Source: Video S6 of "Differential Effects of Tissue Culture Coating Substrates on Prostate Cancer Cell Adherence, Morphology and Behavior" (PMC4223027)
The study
LNCaP cells, a human prostate cancer line from a lymph node metastasis, are known to hold weakly to culture surfaces. The authors grow them on uncoated surfaces or on poly-L-lysine, poly-L-ornithine, collagen type IV, fibronectin or laminin, and compare attachment, growth, shape, movement and gene expression.

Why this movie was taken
It is the laminin condition in a set of six time-lapse movies, one per surface including an uncoated control. Cells were seeded at 1.58×10^4 per cm² in a coated well of a 6-well plate and filmed for 96 h on a Zeiss Axio Observer light microscope with a 20× objective. It is a single greyscale transmitted-light view with no fluorescent marker. The printed clock (h:min:s) runs from 0 to about 96 h; 193 frames implies about 30 min per frame, although the methods state an image every 15 min. Scale bar 50 µm.

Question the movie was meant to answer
How do the shape, arrangement and movement of LNCaP cells on laminin change, if at all, over four days?

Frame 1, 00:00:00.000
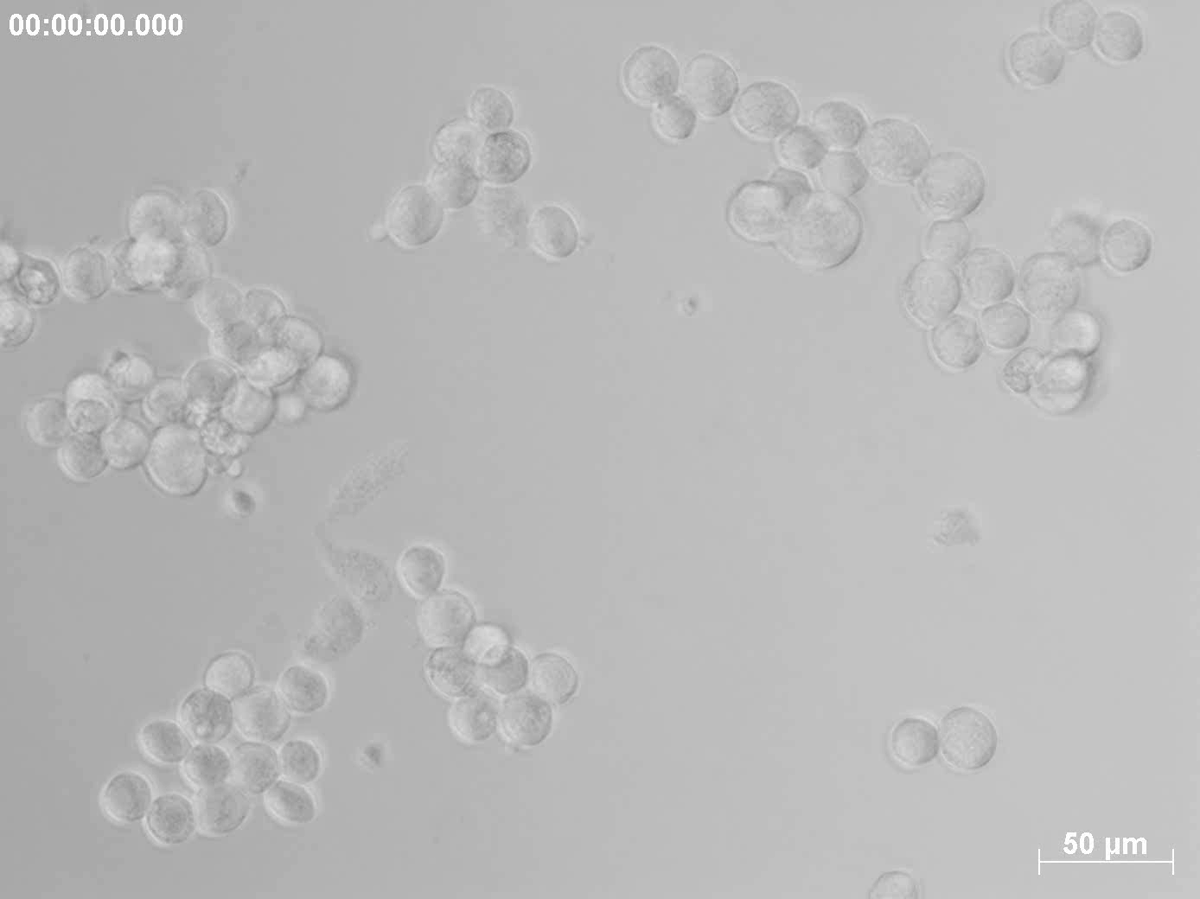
LNCaP cells are prostate epithelial cancer cells that retain E-cadherin, so they readily stick to one another but are known to hold weakly to culture surfaces. Laminin, a basement-membrane protein, offers them ligand for integrins such as α6β1 and α3β1. In adherent epithelial cells generally, integrin binding recruits talin and links the matrix to actin, and Rac- and Arp2/3-driven protrusion then flattens the cell and lets it crawl. The experiment asks whether laminin engages this machinery strongly enough to shift the balance from cell–cell cohesion toward spreading and migration over four days.

At the start, most cells have settled but not spread: they are still spheres roughly 15–25 µm across, with smooth rims and no visible lamellipodia, as in the isolated pair. They already sit in chains and clumps, some stacked out of focus, which probably reflects incomplete dissociation plus aggregation during settling. A few bodies near the lower-left cluster are thin, granular and low in contrast, some elongated, as is the small ragged patch above the pair. None shows a clear lamellipodium or process, so they are more likely dying cells or remnants than early spreaders. Some granular, blebbed bodies within the clumps are probably dying cells too. One frame cannot show movement or how firmly the round cells are attached.

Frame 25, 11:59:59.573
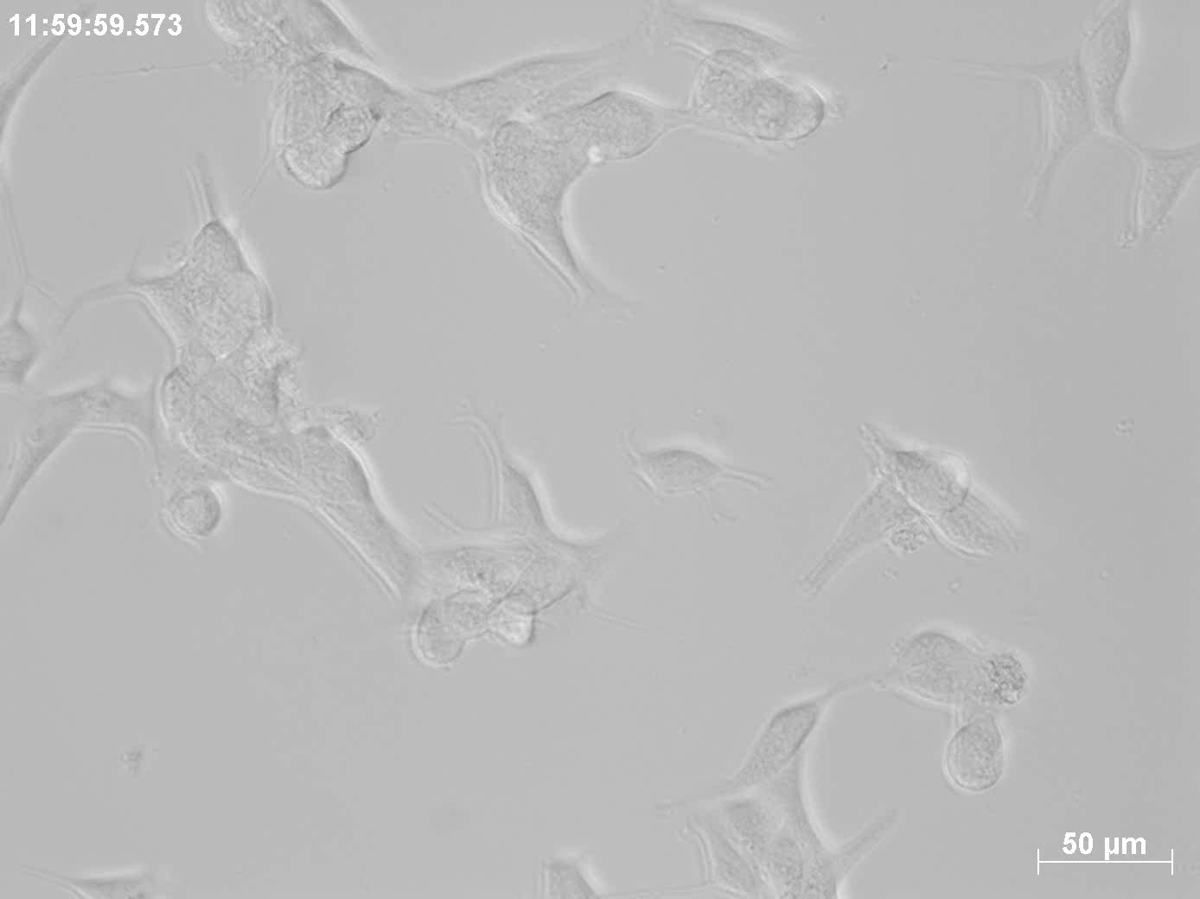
The LNCaP cells have switched from loose settling to adhesive spreading and traction. For the first four hours most stay round while whole clumps shift and repack, so contacts with one another probably hold better than those with laminin. A few cells extend processes from the upper chain by 2 h, and spreading becomes widespread between 6 and 8 h. That lag probably reflects integrin engagement and recovery from detachment, followed by actin-driven protrusion.

By 12 h most cells are flat, spindle-shaped or branched. Their concave edges between anchored tips suggest actomyosin tension. Cells bridge neighbouring clumps, and the large cluster joins the group below it at about 8 h, yet a link running from that group toward the right is drawn out to a thread and lost by 12 h, so contacts remain dynamic. Some cells still sit rounded on spread neighbours. Unspread granular bodies, probably dying cells or remnants, are carried along by the clumps. In the study's uncoated movie most cells are still round at 8 h and many at 12 h, and its clumps shift far less, so laminin probably speeds spreading and movement, though each condition is one field.

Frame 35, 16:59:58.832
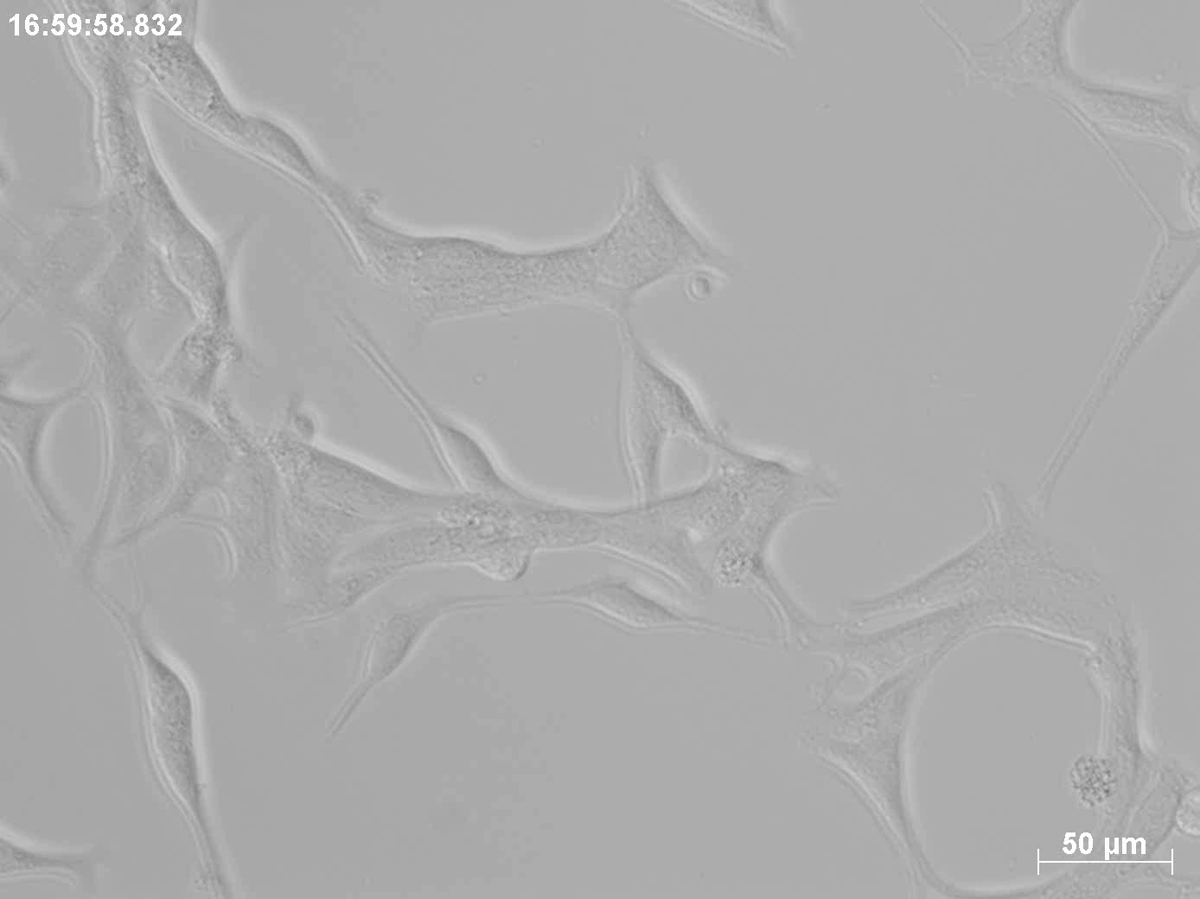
The LNCaP cells are now coalescing into a network as spreading, locomotion and cell–cell adhesion act together, and the first cells divide within it. The trio to the right moves toward the central cluster between about 13 and 14.5 h. One of its cells is a smooth sphere at 14 h, two similar rounded cells replace it at 14.5 h, and both are flat by 15.5 h, when a continuous bridge has formed. In the upper group a spindle-shaped cell becomes a sphere at 15 h and gives way to two smaller cells at 15.5 h. Mitotic rounding, cytokinesis and quick respreading fit both sequences, although no chromosomes are resolved. Rounded cells on the clusters mostly disappear into flattened groups, suggesting that stacked cells are reaching laminin.

By 17 h an intermediate cell also links the upper group to the central strand. E-cadherin probably stabilises such junctions, while actomyosin tension between anchored cells would draw strands taut and keep open spaces between them. Yet connections still fail: the upper group's link toward the top thins, becomes a fine process and retracts, and the lower-right sheet opens into an arc after 16 h. Granular bodies remain unspread and move with neighbouring cells, consistent with passive, dying cells.

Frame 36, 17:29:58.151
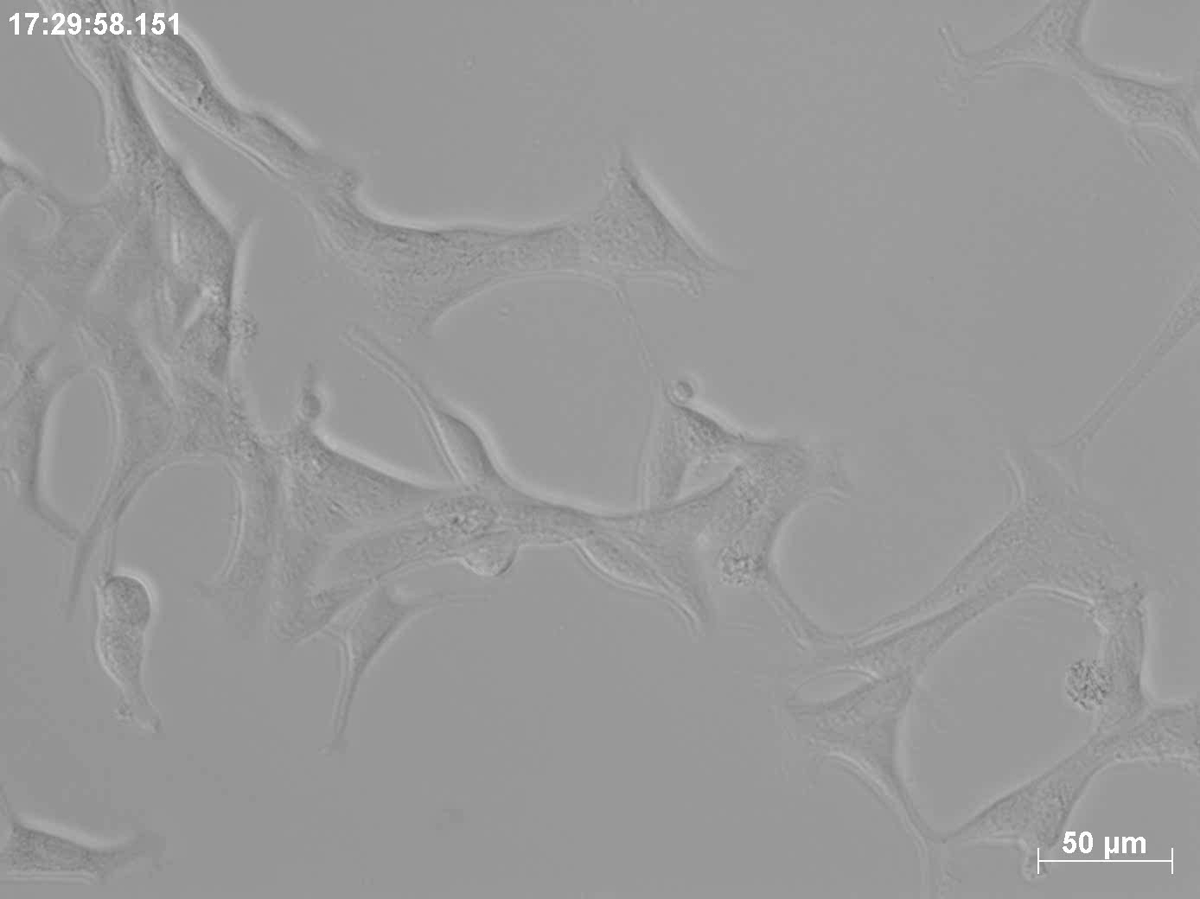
One LNCaP cell gives up much of its hold on laminin and rounds, while the network around it keeps remodelling by contraction. The spindle cell below the left cluster loses its long lower extension, roughly halves in length and pulls up beside the cluster, its near end rounded and a narrow, irregular tail behind. Entry into mitosis would explain this well: in other cells, mitotic integrins couple poorly to actin, which weakens matrix adhesion, while adhesion to neighbours is strengthened (PMC10104879). Failure of the far adhesions with actomyosin reeling the body in would look similar, and a single 30 min step cannot separate the two or show whether contact with the cluster guided it.

Contraction also reshapes bridges. The intermediate cell draws down onto the central strand, leaving only a fine thread to the upper group, so that link was less stable than it seemed. The pair beneath the strand separates. The elongated cell at the upper right loses its fine thread above but plants its lower process on the lower-right group. Meanwhile, the lower-right cells move inward beneath the opening, bounding it more tightly. Adhesion and cohesion therefore remain reversible.

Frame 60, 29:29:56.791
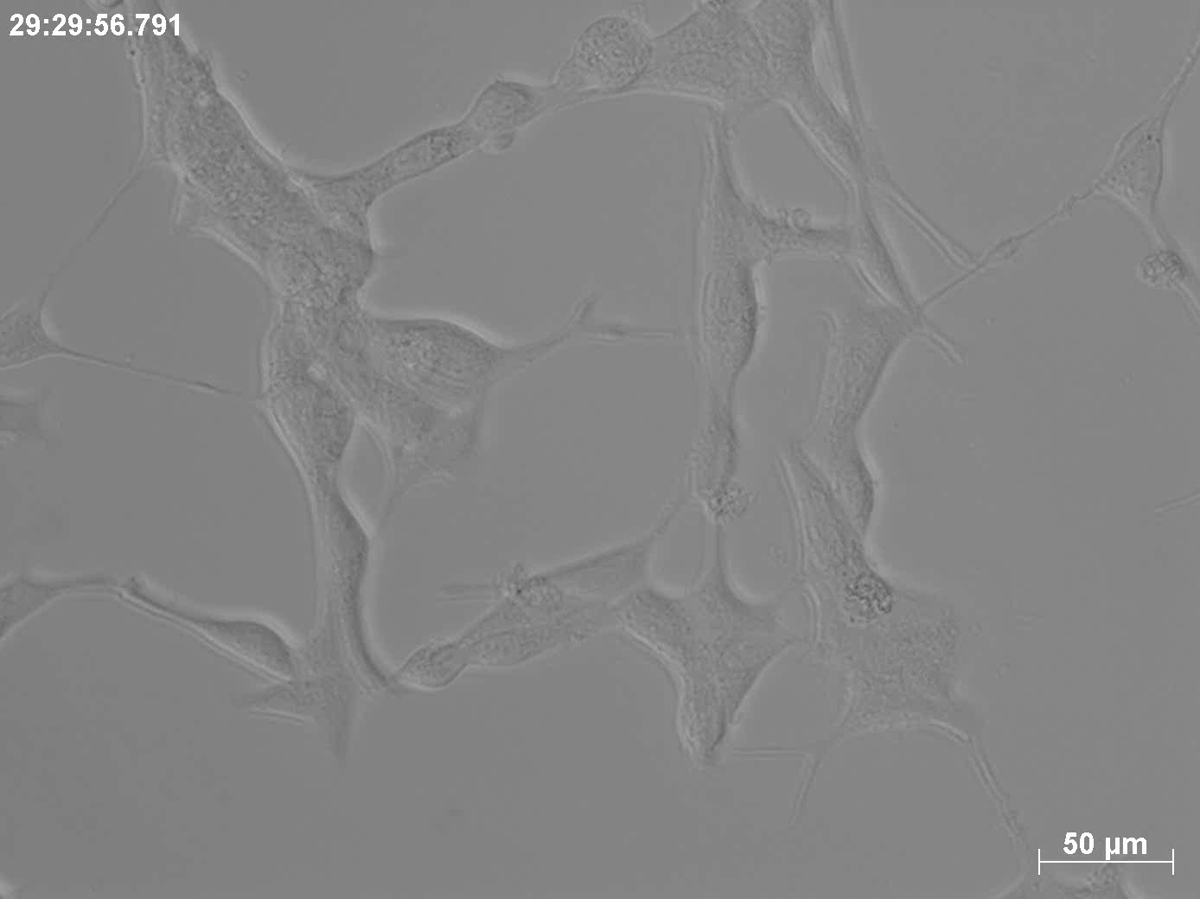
The LNCaP cells are gathering into thicker cords separated by larger open spaces, so cohesion and contraction now appear to outweigh further spreading on laminin. The left cluster, a lacework with several small openings until about 23.5 h, progressively closes most of them and by 29.5 h is a dense column. Its outlying neighbours on the left keep only fine threads or lose contact, as expected where actomyosin pulls cells together and thins the junctions between them.

A clear division precedes this. The cell that shortened below the left cluster becomes two touching spheres at 18 h; the pair stays together, flattens and is drawn into the cluster by about 20.5 h. Mitosis therefore explains its rounding, and the daughters probably rejoin the tissue through neighbour contacts. By contrast, a cell that shortens and partly rounds below the strand at 25 h reflattens as one cell.

Individual links still turn over: the upper group rebuilds its bridge to the central strand by 19.5 h, while the direct diagonal cord from the left cluster is lost between 21.5 and 23.5 h. The right-hand group loses its ring and draws closer to the strand, mainly from 21.5 to 25.5 h. Long spindle cells add connections on the right after 25 h. Two rounded cells in the upper link at 29.5 h could be contracting or preparing to divide.

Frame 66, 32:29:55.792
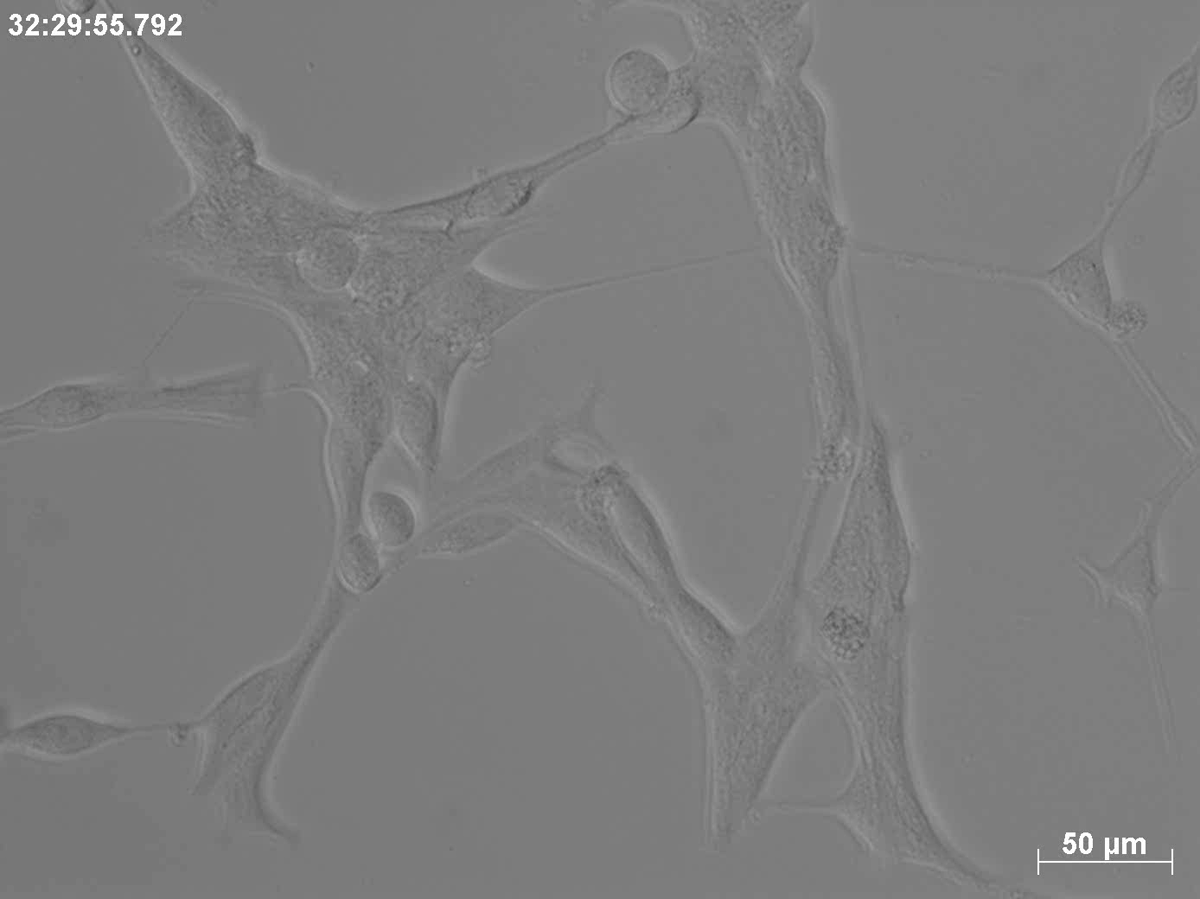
The LNCaP network keeps contracting into fewer, straighter cords, while cells divide inside it. Where the left column meets the lower strand, one cell has become a smooth sphere about 23 µm across by 32 h, and half an hour later two smaller rounded cells, about 18 µm, lie side by side. Mitotic rounding followed by cytokinesis fits that timing and size, although no chromosomes are resolved. In the upper link, the larger of the two rounded cells probably divides as well: three rounded bodies line the link at 30 h, and one soon merges into the upper group. The others travel toward that group, where by 32.5 h a new sphere stands beside a flatter cell.

The central and right-hand cords close the gaps between them and merge by about 32 h, probably through contraction and growing cell–cell contact. The lower strand swings upward to rejoin the left cluster at a new point. The cluster sends a fine process across to the central cord, while its left neighbour detaches and re-extends. The cluster itself broadens, so thickening is not one-way.

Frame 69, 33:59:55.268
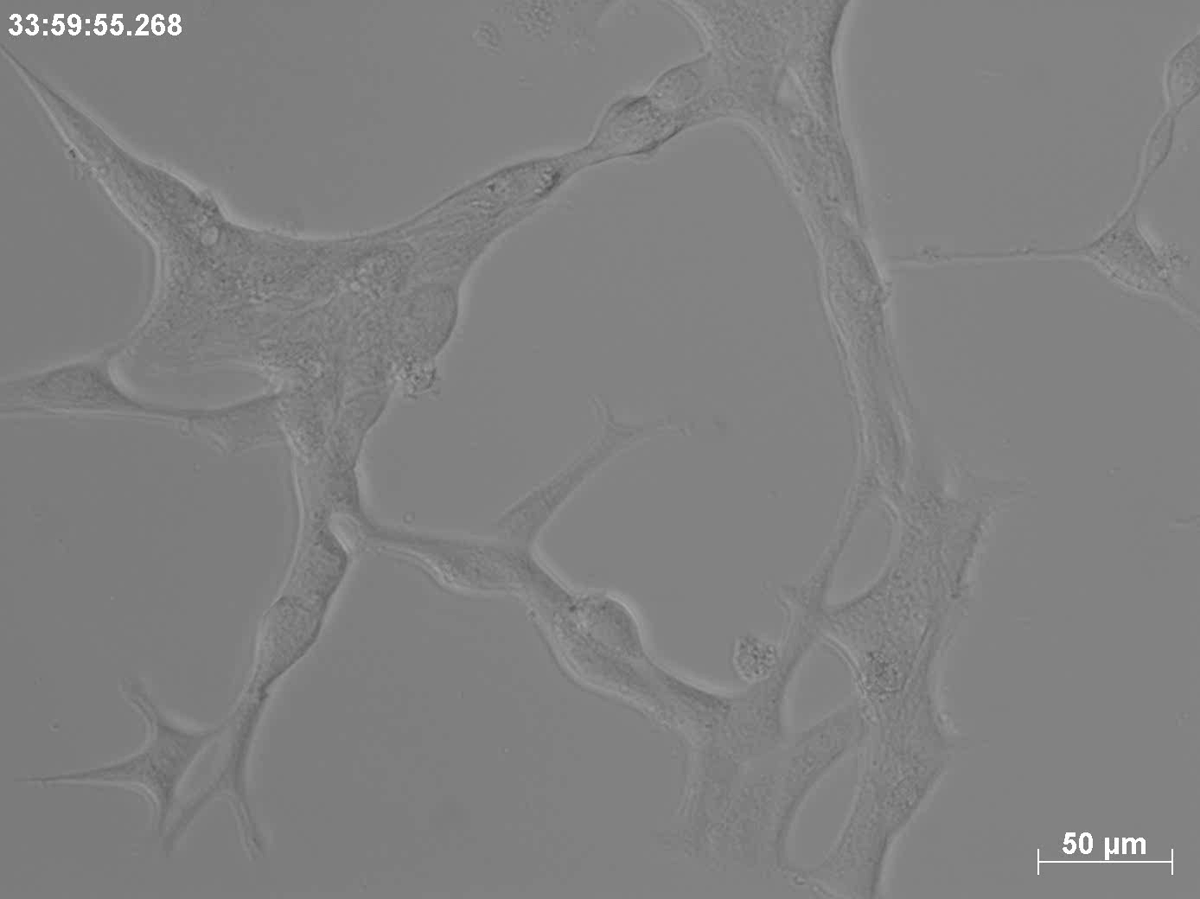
Cell division is now remodelling the LNCaP network alongside crawling and contraction. Next to the earlier pair, a spindle cell at the base of the left cluster has apparently rounded into a smooth sphere by 33 h. Two smaller, overlapping rounded cells replace it by 33.5 h and have merged into the column by 34 h, a sequence that fits mitotic rounding, cytokinesis and rapid respreading. The earlier pair also flattens into the strand, as daughters would. In the upper link, the sphere gives way by 33 h to two smaller rounded cells beside the flatter neighbour, and these then flatten; division is likely there, though overlap leaves some doubt.

Cells elsewhere still make and break contacts. The cluster's process toward the central cord retracts into a blunt lobe by 33 h, while the left neighbour rejoins, enclosing an oval gap. A branched cell pushes a process into the central space, and right-hand cord cells broaden around new openings. Retained neighbour contacts probably help daughter cells reintegrate.

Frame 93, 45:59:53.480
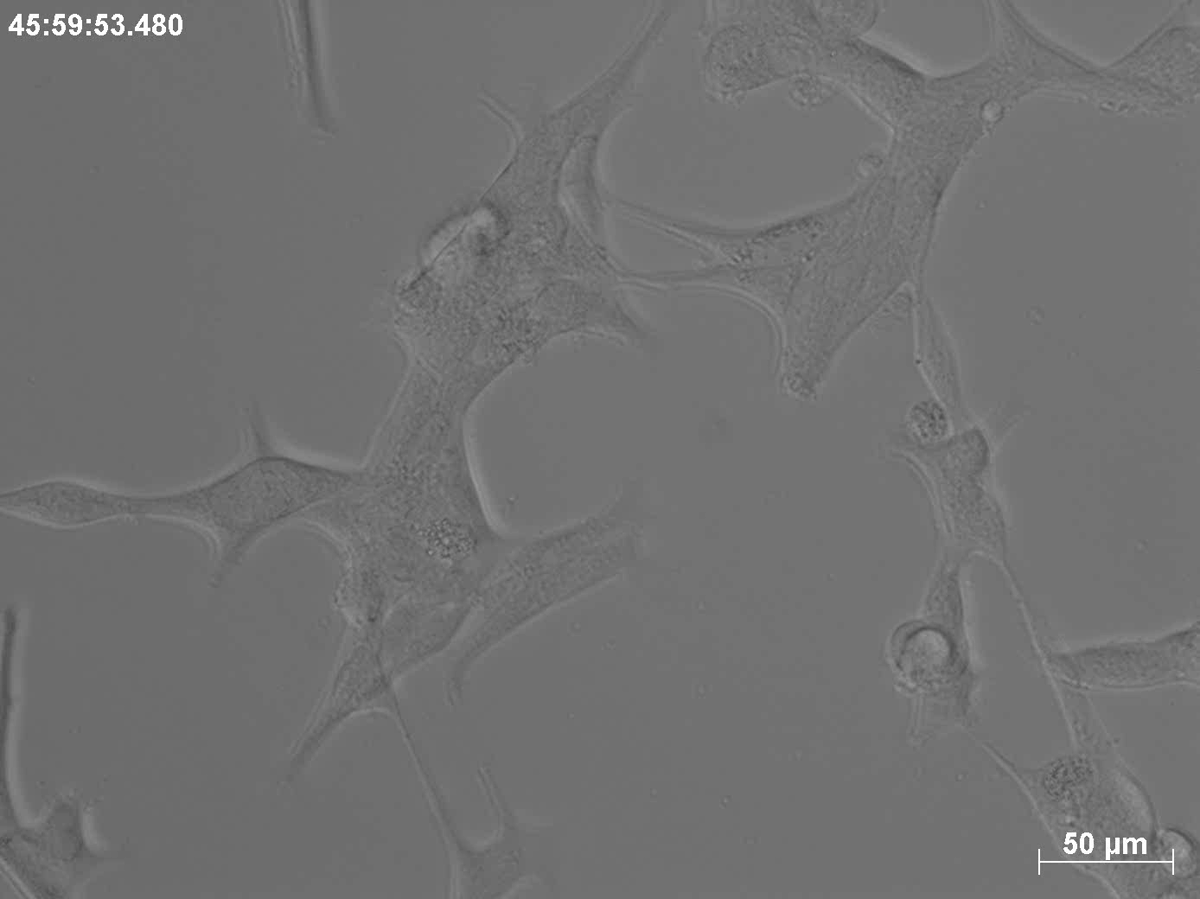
The LNCaP cells first contract the network into one large ring, then break it, so tension both builds cords and exposes their weak points. The small openings in the right-hand cord have closed by 36 h, and taut cords frame a single open space at 38–40 h. Between 40 and 40.5 h the beaded tether above the left cluster gives way and its cells recoil onto the cluster as a bright, raised mass, which is therefore at least partly piled-up cells. The right side thins to a thread by 41 h and has parted by 44 h; the lower strand snaps by 44.5 h. Actomyosin pull probably exceeded the hold of the few junctions or laminin contacts left in those thinned segments. The freed cells re-extend: flat cells fan out from the left cluster, and a spindle cell relinks the right-hand chain to the upper group by 45 h.

Division continues within this remodelling. A sphere in the right-hand cord at 39 h becomes two rounded cells at 39.5 h, as does one to its right. A sphere beside the left column, present from 41.5 h, becomes a pinched doublet at 44 h, a clear likely cytokinesis, and its daughters are no longer rounded by 46 h.

